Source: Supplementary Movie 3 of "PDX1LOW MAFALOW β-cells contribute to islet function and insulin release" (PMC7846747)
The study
The authors change the balance of β-cells with low and high levels of the transcription factors PDX1 and MAFA in mouse and human islets and measure islet function. In one part they use hM4Di, a designer receptor placed in β-cells with Ins1Cre and activated by a synthetic ligand, to manipulate β-cell electrical activity.

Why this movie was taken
It is part of the test of the hM4Di tool. Isolated mouse islets that carry Ins1Cre but no hM4Di allele (hM4Di-/-, the control genotype) are filmed in 11 mM glucose before and after adding the hM4Di ligand J60 (1 µM). Grey level reports calcium, brighter when it rises; the indicator used for this movie is not stated. Single panel. Playback is 30 frames per second; real frame interval, scale and the frame of J60 addition are not given. In the companion hM4Di+/- movie the depolarizing stimulus KCl is added at the end; whether this was also done here is not stated.

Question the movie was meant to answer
What does calcium activity look like in islets without the receptor, before and after J60 is added?

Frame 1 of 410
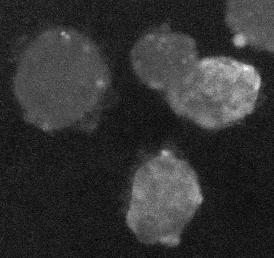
Several isolated mouse islets lie in 11 mM glucose, each a ball of hundreds or more endocrine cells, mostly β-cells, with α- and δ-cells concentrated toward the rim. From other work, β-cells metabolise glucose, the rising ATP/ADP ratio closes K-ATP channels, the membrane depolarises, and calcium enters through voltage-gated channels to trigger insulin release. Gap junctions couple the β-cells, so at this glucose level an islet typically oscillates as a unit, while separate islets keep their own rhythm.

hM4Di is a Gi-coupled receptor that, when bound by J60, can lower cAMP and hyperpolarise cells through GIRK potassium channels. These islets carry Cre but no hM4Di, so the test is whether J60 alone, or the Cre background, disturbs calcium activity.

The islets start in unequal states: one lobe of the touching pair has a strong, patchy calcium signal, its partner and the large neighbouring islet are dim, and the lone islet below is intermediate. Probably they are caught at different phases of their oscillations, though uneven indicator loading or focal depth could also contribute, and one frame cannot separate these. The few bright spots at islet edges may be single non-β-cells or damaged cells with high calcium.

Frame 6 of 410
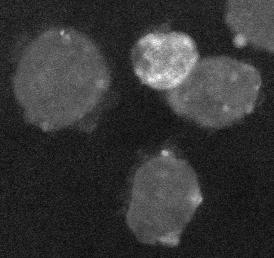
Each islet is cycling through calcium pulses on its own rhythm. The smaller islet of the touching pair goes from rest to high calcium across nearly its whole cell mass within one frame interval and stays high, as expected when gap junctions spread depolarisation and voltage-gated channels open together. Its larger partner had already been declining over several frames, and the lone islet also faded gradually. The large separate islet gave a brief, weaker whole-islet pulse in between. Fast rise and slower fall probably reflect sudden channel opening, then repolarisation with pumps clearing calcium from the cytosol.

The pulse stops at the contact between the paired islets, so touching has not joined them into one electrical unit. A few cells in the larger partner stay bright as their neighbours dim, perhaps less well coupled or non-β-cells.

These reversals support oscillation phase, rather than loading or focus, as the main cause of the unequal start. This is probably pre-J60 activity, though the addition time is unknown.

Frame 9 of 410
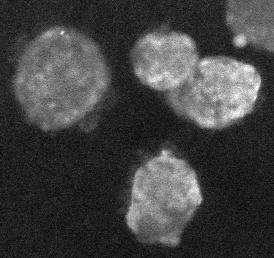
Several islets fire within a frame of one another. The larger islet of the touching pair jumps from rest to high calcium at frame 8, together with a slight rise in the islet only partly in view, and the lone islet does so one frame later, most of each rise falling within a single frame interval. Meanwhile the smaller partner starts its slower decline. The large separate islet brightens a little in interior patches at frame 7, then at 9 gives a broader but still modest pulse, so it fires more often and more weakly than its neighbours. The smaller partner's earlier start shows that the islets can fire on their own schedules, but four others starting at frames 8 to 9 could reflect a weak shared influence as well as coincidence of phase; one cluster cannot tell.

Recruitment is incomplete: the larger partner's zone beside the contact barely rises, perhaps because those β-cells are weakly coupled, or lie partly out of focus.

Some cells that outshone resting neighbours do not join the pulses: one at the large islet's rim no longer stands out, and a cluster at the lone islet's edge barely changes. That favours non-β-cells, possibly α-cells, which in other work can be quieted during β-cell activity, but no marker identifies them here.

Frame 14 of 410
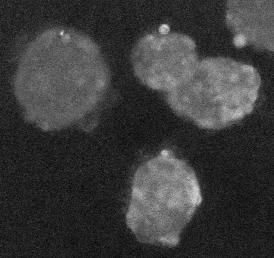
The islets are ending their pulses one after another, and not simply in the order they began: the large separate islet, which fired together with the lone islet, loses most of its pulse by frame 10, whereas the lone islet first builds to a peak at 12 and drops only at 13. Each islet's own network therefore seems to set how long its pulse lasts. The larger paired islet holds high calcium until frame 11, then drops sharply, and the smaller partner keeps fading as it has since frame 9. Falls can thus begin suddenly and be followed by a slower tail. Probably potassium channels repolarise the coupled β-cells together, calcium entry stops, and pumps clear the remainder. A patch at the larger partner's far rim stays high longest.

As the islets quieten, a round cell on the smaller paired islet's outer edge brightens at frame 12 and stays bright, out of step with the β-cell mass. It could be an uncoupled or non-β-cell, or a damaged cell filling with calcium; a focus shift is less likely. A rim cell in the large islet stands out again, so the pulse may simply have masked it.

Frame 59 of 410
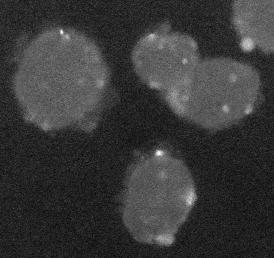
The coordinated β-cell activity has subsided: the last tails clear by about frame 25, and no islet gives a whole-islet pulse from then to 59. Probably β-cell membranes are staying repolarised, with potassium conductance outweighing the drive from glucose. Shared quiet across islets hints at a common influence, such as temperature, perfusion or J60 off-target action; chance alignment of long silent phases remains possible.

Local groups and single cells remain active. A patch low on the lone islet's side flares at about frame 32, peaks near 35 and fades over roughly ten frames. A cell at the smaller paired islet's edge next to the notch brightens over the same period, peaks near 40 and is dim by 50. At frame 47 a cap of cells at the large islet's rim flashes for one to two frames without recruiting the rest, perhaps β-cells reaching threshold while coupled resting neighbours hold the pulse local. Persistent clusters at the lone islet's rim, and the larger partner's contact zone, outshine resting neighbours, supporting weakly coupled or non-β-cells.

The round cell on the smaller islet peaks near frame 15 and fades by about 28, through either calcium recovery or rupture with indicator loss.

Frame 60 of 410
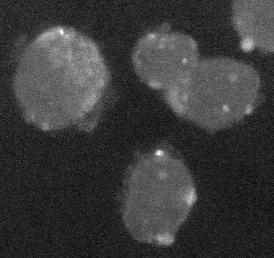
The large separate islet is starting a new calcium pulse, and this time the β-cells are caught while only part of the mass is recruited. Within one frame interval calcium rises across the side facing the paired islets and over the adjoining rim, strongest in patches at the edge, while the opposite flank and much of the lower part stay near rest. Probably a more excitable group of β-cells reached threshold first and depolarisation is spreading from it through gap junctions; a single frame cannot tell a travelling wave from a response that stays regional.

A flank cell that stood out at frame 59 now matches its active neighbours, so the pulse may be masking it, or its own calcium has fallen.

The paired and lone islets stay quiet, so the islets still keep separate rhythms. This weakens my suggestion that a common influence silenced them all: at least this islet remains excitable, whether or not J60 is present yet.

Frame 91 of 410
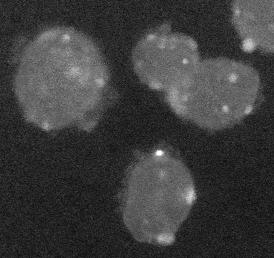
The β-cells of the large separate islet now fire in brief regional pulses rather than the whole-islet pulses seen early on. After frame 60, calcium falls within a frame, lifts slightly at 63 and jumps again at 69, each time in the rim cap and along the flank facing the paired islets, then fades to rest by about 78. A new bout opens at 87, again from the rim cap but now running deep into the interior, with a weaker rise at 89; by 91 only an interior patch stays clearly raised. Activity does not reach the opposite flank strongly, which weakens my idea of a wave spreading from frame 60. Probably drive is near threshold, so local groups fire while resting neighbours, linked by gap junctions, draw off their current.

The flank cell stands out again from frame 75, so the pulse had masked it. A small cell at the large islet's lower edge flares at about 78 to 86. The islet only partly in view gives a small pulse at 74, while the β-cell mass of the paired and lone islets stays quiet. J60's contribution cannot be judged without its addition time.

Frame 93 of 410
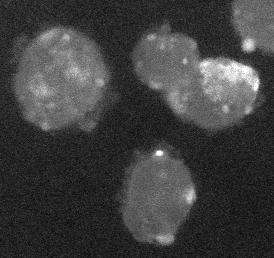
The larger paired islet ends its long silence as β-cells in its outer half fire strongly: at rest at frame 92, they reach high calcium by 93. The active territory runs from the notch beside its partner along the outer rim, with a weaker patch inside, while the lower half and most of the contact zone stay at rest. Probably the rim cells reached threshold first, and the sharp border is either an advancing front or the limit where gap-junction current no longer recruits neighbours. The smaller partner remains silent, so the contact does not transmit this pulse. One bright cell is now lost in the active region, probably masked.

In the large separate islet, the bout that began at 87 culminates in a broad, modest pulse: at 92 calcium rises across most of the mass, opposite flank included, and by 93 it is receding to two interior patches. Its firing is therefore not purely regional; coupling can still recruit widely. The lone islet stays quiet.

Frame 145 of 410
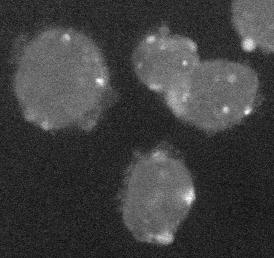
The β-cell networks fall back into a second shared quiet period, probably because potassium conductance again outweighs the depolarising drive from glucose. The larger paired islet's pulse peaks at frame 94, drops sharply at 95 and tails off by about 105, its lower half never recruited, so the border seen at 93 was a limit rather than a passing front. The large separate islet keeps faint interior patches and settles over the same period. The smaller paired and lone islets give no pulse at all, and the islet only partly in view a single small one at 110. Because firing resumed after the first silence, quiet alone is not evidence of a J60 effect.

Single cells behave differently. A cell at the lone islet's tip, intense at 93, is dim by 102. The large islet's flank cell and one on the larger paired islet's outer rim brighten to 145 by about a quarter more than the slow rise that the resting islets and empty medium share, which is probably a display correction. They may be non-β-cells, perhaps α-cells freed from β-cell inhibition, or stressed cells gaining calcium. A cell within the larger islet's formerly active zone reappears at 102, confirming that the pulse masked it.

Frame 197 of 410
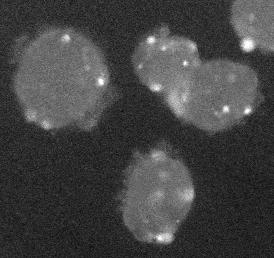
Two islets leave the second silence in their own ways. The large separate islet opens a bout of modest pulses at frames 150 to 151, 155, 163 and 166, and the leading region moves: first an interior group near the facing flank, then the lower rim and opposite side. It settles by about 180. A shifting start suggests that several groups of its β-cells lie close to threshold.

The β-cells of the larger paired islet fire more strongly. At rest at frame 159, they rise at 160 from the notch into the interior, and by 161 the pulse has spread along the whole outer rim and, more weakly, to the lower rim. Gap junctions thus recruit neighbours over about two frames. A second burst follows at 165, and calcium declines to rest by about 188. The strongest region again runs from the notch along the outer rim, as at 93, suggesting a stable group of more excitable or better coupled β-cells. The smaller partner's β-cell mass stays silent, so the contact blocks spread of this pulse too.

Two rim cells of the smaller islet brighten gradually, while the lone islet's flank patch dims at 152 to 157 and an interior cell brightens. These remain unidentified, and none of this can yet be assigned to J60.

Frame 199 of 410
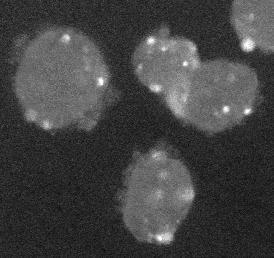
A small group of cells in the smaller paired islet is raising its calcium at the edge next to the notch, while the rest of that islet stays near rest. The upper corner of this edge was already somewhat bright at frame 197, and by 199 the signal is modestly stronger in a strip running from there down to the notch. This may be a local group of β-cells reaching threshold, with resting neighbours drawing off current through gap junctions, or the first stage of a wider pulse. Non-β-cells at the rim could also produce it, and the rise is too small and brief to decide.

The larger partner does not respond across the notch, although its own excitable territory begins there, so the two networks still appear electrically separate.

The large separate islet and the lone islet show no coordinated rise, and the bright rim cells largely hold their calcium. Nothing here suggests a shared response to J60.

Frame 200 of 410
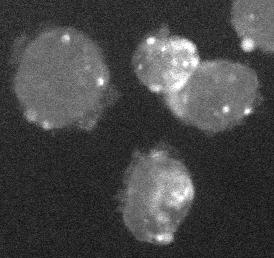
The smaller paired islet has launched a strong β-cell pulse, its first seen since the opening frames. The calcium rise along its notch edge at frame 199 was therefore probably the first stage, favouring β-cells over isolated non-β rim cells. One frame later calcium is high from that edge through the interior and along the contact, while the outer flank rises only weakly. Gap-junction current is probably recruiting cells outward from an excitable group, though the spread may yet stop partway. Most of the larger partner stays near rest, but the corner of it that lies across the notch brightens by about a third in the same frame. Glare is an unlikely source, since neighbouring dark medium does not brighten, so some excitation may cross here without recruiting the rest.

The lone islet also ends its long silence in this same interval. Its flank patch, already bright at 199, sits within the strongest activity and may mark the initiating cells; the opposite side and the tip cluster change little.

Two unconnected islets firing together could reflect a shared disturbance, but the quiet large islet makes coincidence plausible and a general depolarising stimulus unlikely.

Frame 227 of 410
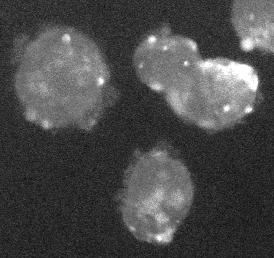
Β-cell networks in four islets are active by frame 227, but in patches and with staggered starts. The smaller paired islet's pulse builds to 202, reaches its outer flank only weakly, and fades to rest by about 220, leaving a bright notch-edge corner. The larger paired islet answers late: its notch corner stays slightly raised from 200, and at 210 the notch and adjoining outer rim fire a separate regional pulse that decays by about 220. From 219 the large separate islet shows a modest, lingering rise centred on interior cells.

The larger paired islet then fires again, from the outer rim at 225, along the whole rim to the notch by 226 and into the interior by 227. Its pulses at 93, 160, 210 and 225 share this territory but come at shortening intervals, so the excitable group is stable while the rhythm is not. The lone islet and the islet only partly in view both start at 227, a clustering that could be chance or a weak shared influence. The smaller paired islet stays silent, arguing against a general depolarising stimulus.

The lone islet's new activity centres on interior and lower cells, weakening my view of its flank patch as the initiator. With J60 timing unknown, these pulses show persistent excitability, not a drug effect.

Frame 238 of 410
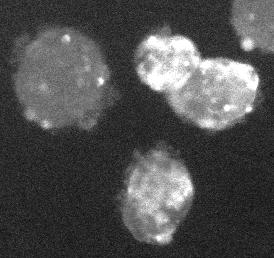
The β-cells of the larger paired islet are now pulsing repeatedly instead of firing once: calcium along the notch-to-outer-rim territory peaks at frames 227, 231, 234, 236 and 238 and drops between, and the later bursts involve more of the interior and lower rim. Fast bursts grouped within slower active phases fit well, a compound pattern known in mouse islets, where slow metabolic cycles are thought to gate bursts that calcium-activated potassium channels end (PMC8682964).

The smaller partner is at rest at 236, rises across its mass at 237 while its neighbour is in a trough, and is high by 238, with its outer flank joining less strongly. Its gap junctions can therefore recruit almost the whole mass. Its notch corner had faded beforehand, so no initiating site is visible. It had stayed silent through its neighbour's earlier bursts and starts out of phase with it, so the two networks are at least largely separate, although both rise at 238.

The lone islet dims by 231, lifts at 233, then refires strongly at 237 to 238 in its upper and middle cells. The large islet fades to rest, arguing against a general stimulus such as KCl.

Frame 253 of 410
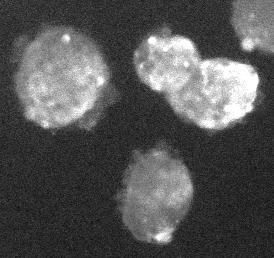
The larger paired islet's β-cells continue a train of short bursts within an active phase. They peak at frames 241, 247, 250 and 253, each within one frame interval, and fall nearly to the trough within one to three frames. The notch-to-outer-rim territory, interior and lower rim all take part, the contact zone far less. Probably potassium conductance ends each burst while metabolism keeps the cells near threshold.

The smaller partner holds a raised plateau that also carries bursts: calcium sags to 246, then jumps at 247 and 250 in the very frames when its neighbour fires, before declining to 253. At 241 and 253 the larger islet fires without it. The contact may therefore pass enough current to align some bursts, or a shared influence may act on both; it is not a complete electrical barrier with certainty.

The lone islet refires at 246 and more widely at 249, then dims, except at its persistent bright cluster.

The large separate islet, at rest through 252, shows a broad pulse at 253, strongest in its lower half and including the opposite flank, so coupling can still recruit most of its mass. The partly visible islet had pulsed at 252. These near-coincident starts could suggest a shared trigger, but the fading lone islet argues against KCl or any uniform depolarisation.

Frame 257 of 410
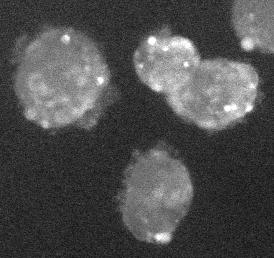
The larger paired islet's β-cells end their burst together: calcium stays high from the notch along the outer rim through frame 254, collapses across this territory by 255, then falls only slightly to 257. With no receding front, repolarisation probably spread through gap junctions faster than one frame interval, leaving slower calcium clearance as the tail. The burst lasted about two frames, one of the longer ones in this train of brief bursts. A pair of interior cells and several at the rim remain bright, showing that the burst had masked them. They may be non-β-cells or stressed cells.

The smaller partner has stopped bursting and declines smoothly, staying brightest along the notch edge. Its fall neither jumps nor pauses as its neighbour repolarises, so this repolarisation does not visibly cross the contact.

The large separate islet drops partway at 254 and then holds moderately raised calcium in lower and interior patches, so its cells have not fully returned to rest. Its earlier drop shows that the islets end their pulses separately even when they start together. The lone islet keeps fading except at its bright edge cluster, giving no sign of a common J60 response.

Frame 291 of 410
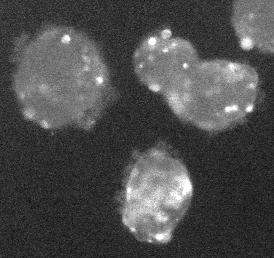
The lone islet's β-cells enter a prolonged active phase. At rest through frame 269, they fire first at the flank in frame 270; by 272 the upper and middle mass has joined and by 278 most of the islet. This supports the flank group as an initiator here, although other cells led at 227. Calcium then stays raised with bursts on top, near 278, 283, 285 and 291, the one at 283 more regional. Probably coupled β-cells burst while metabolism holds them near threshold.

The larger paired islet keeps bursting every few frames, most strongly at 258, 267 and 274. The burst at 267 involves nearly the whole islet, whereas by 280 only the notch and outer rim respond, and calcium is near rest by 291 apart from small patches. The large separate islet fires broadly at 265, its strongest pulse so far, and again at 269 and 273 before settling by about 285. The smaller partner's decline ends by about 270. Sustained firing in three islets while one rests argues against both KCl and a uniform silencing by J60.

A round cell at the smaller islet's outer edge brightens from about 267 and peaks near 278. If it is the cell seen at frame 12, its earlier fading was recovery, not rupture.

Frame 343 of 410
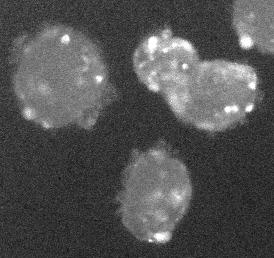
The lone islet's β-cells end their active phase by about frame 300, probably as potassium conductance rises and calcium entry stops. Its flank and mid-interior cells dim last, and the same flank region brightens slightly again from 326, most at about 334, without recruiting the rest. This group is probably more excitable, held in check by coupling to resting neighbours.

The smaller paired islet activates gradually at its edges: calcium rises along the outer and notch edges by 317 to 334, then steps up in scattered interior and contact-side cells at 335 to 341 and stays up. Weakly synchronised β-cells could do this, though non-β rim cells may contribute. Its larger partner keeps bursting every few frames, clearly at 310, 313, 317, 334 and 339, now confined to the territory from the notch along the outer rim.

The large separate islet fires two clear pulses, at 302 and 307, each within one frame interval. They cover its upper rim, interior and the side away from the pair but spare the lower part, so its active territory differs from that at 60. These differing behaviours still give no sign of uniform J60 silencing or a KCl response. The round cell at the smaller islet's edge fades again, by recovery or indicator loss.

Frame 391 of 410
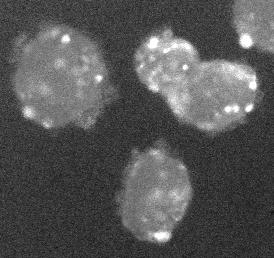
The islets' β-cells have moved into local, low-level activity, with no whole-islet pulse in any frame of this stretch. In the larger paired islet the outer rim still bursts, at 345, 349, 357, 367, 369, 379 and 388, less often than before and without recruiting the lower half. A contact-side patch stays raised throughout, as does the smaller partner's notch edge. Probably these groups sit near threshold while coupled resting neighbours hold them back. The lone islet shows only faint fluctuations near its flank, and the large separate islet stays quiet apart from an interior cell that brightens from about 387.

The round cell on the smaller islet's outer edge rises again at about 358, holds through 375 and fades by 391. If it is the cell followed earlier, this further cycle argues against rupture or indicator loss and favours a living, poorly coupled cell, type unknown.

No KCl-like response appears. The lone islet was silent for longer earlier and recovered; the large islet's quiet is its longest yet. A late J60 effect on it cannot be excluded, but a silencing common to all islets can, since the larger paired islet still bursts.

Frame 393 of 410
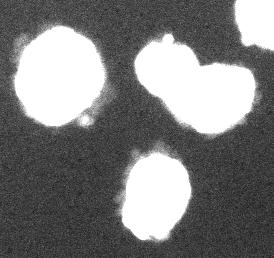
All the islets' β-cells now depolarise together, the first truly shared response in the movie and very probably the addition of KCl, as in the companion film. Raised external potassium shifts the potassium equilibrium potential, so membranes depolarise and voltage-gated calcium channels open without needing K-ATP closure or gap-junction recruitment. The partly visible islet leads at frame 392, along with the larger paired islet's outer rim and the smaller partner's notch edge, while the large and lone islets stay near rest; by 393 every islet is saturated. This order suggests potassium arriving from that side, although the paired islets' regions were already near threshold. Two islets staying dim at 392 while others brighten, with the empty medium rising only about a tenth by 393, argues against a gain change.

Previously quiet areas respond fully, so their β-cells were viable and electrically silent, not damaged. Faint material around the rims brightens much less, partly through glare, and is probably non-excitable or dead tissue, but one cell at the large islet's lower edge responds strongly. Saturation hides differences between cells and across the contact.

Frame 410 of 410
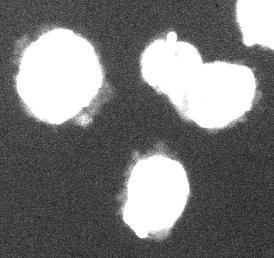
The depolarised β-cells now hold calcium high in every islet instead of oscillating. If the stimulus is KCl, raised potassium holds the membranes depolarised, so repolarisation cannot end the pulse and calcium entry persists despite clearance. The response eases from its peak by frame 395, when the saturated area of the fully visible islets has shrunk by about 15%, then creeps back slightly to 410. A strip near the larger paired islet's contact and the lone islet's lower tip drop below saturation. Partial inactivation of calcium channels probably produces this peak and plateau, though islet shrinkage or a slight shift could contribute. The lower-edge cell of the large islet also dims, so its rise was partly transient.

This plateau shows that calcium entry and the indicator still work at the end. In the companion film of receptor-bearing islets, of equal length and with its final depolarisation at nearly the same frame (389), strong pulses stop by about frame 230 and all four islets are flat from about 240 onward. Here pulses continued well past that point, most persistently in the larger paired islet, which fits J60 having little effect without hM4Di. The unknown addition time still prevents a strict before-and-after comparison.

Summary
In these islets, β-cells probably turn 11 mM glucose into calcium entry by closing K-ATP channels, depolarising and opening voltage-gated calcium channels, with gap junctions coordinating neighbours. Pulses at frames 1–14 covered most of each islet. A quiet period (about 25–59) held only local flashes. The large separate islet then fired regional to broad bouts (60–69, 87–92, 150–166), and the larger paired islet regional pulses (93, 160, 210, 225). The smaller paired and lone islets resumed at 200. Activity was densest from about 225 to 291: the larger paired islet burst every few frames, its partner held a plateau carrying bursts (237–250), the lone islet had two active phases (227–253, 270–291) and the large islet fired its strongest pulses (253, 265). The large islet fired last at 302 and 307; the larger paired islet's rim kept bursting to 388. At 392–393 every islet rose to saturation and stayed high to 410. This is very probably KCl, which holds membranes depolarised so that calcium entry persists. A slow brightening of islets and empty medium alike through the film is probably a display correction, not calcium.

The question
The movie answers this largely, though not strictly. Without hM4Di, islets show calcium pulses with partial recruitment and long silences, and no frame before 392 shows a lasting silencing or activation of all islets. The addition frame is not given, but the companion hM4Di+/- film has the same length and its final depolarisation at nearly the same frame (389). There, strong pulses stop by about 230 and all four islets are flat from about 240. If both films followed the same schedule, J60 was present here by then, yet pulses continued: large islet to 307, lone to 291, larger paired islet to 388. Frame-to-frame activity after 240 was similar to or above that before 220 in these three, lower in the smaller paired islet and slightly lower in the partly visible one. This supports J60 having little effect without its receptor, in line with the authors' caption. From about 310 only the paired islets were clearly active, so a late decline in the others cannot be excluded; long silences also occurred early. The response at 393–410 shows that calcium entry remained possible, but does not test J60.

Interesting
1. The larger paired islet repeatedly fired most strongly from the notch along its outer rim (93, 160, 225, 253, 317). This may be a stable group of more excitable or better coupled β-cells, possibly differing in maturity. In the large islet the leading region moved (facing flank at 60, lower rim at 155, far side at 302), as in other work where leading regions shift between waves (PMC11820101). The pattern is clear; the cause is uncertain, and focal depth could contribute. Volumetric imaging, targeted photoinhibition and later PDX1/MAFA staining would test it.

2. The touching islets usually fired separately (5, 93, 160, 241), but a corner of the larger one rose with its partner at 200, and both burst in the same frames at 247 and 250. Weak coupling across the contact is possible. Separate islets also tended to start within a frame of each other (8–9, 200, 225–227, 237–238, 252–253), more often than shifted versions of the same records would, so a weak shared influence such as perfusion or secreted signals may add to each islet's own rhythm. With so few islets this is suggestive only. Connexin36 staining, stimulating one islet, or varying flow could test it.

3. Some cells stayed bright or cycled out of step with their β-cell mass, including the smaller islet's round outer-edge cell (12, 267, 358). They may be α- or δ-cells, poorly coupled β-cells or stressed cells. That such behaviour exists is clear, but identity is unknown, and following the same round cell is tentative. Lineage reporters, a viability dye and hormone staining after imaging would distinguish them.

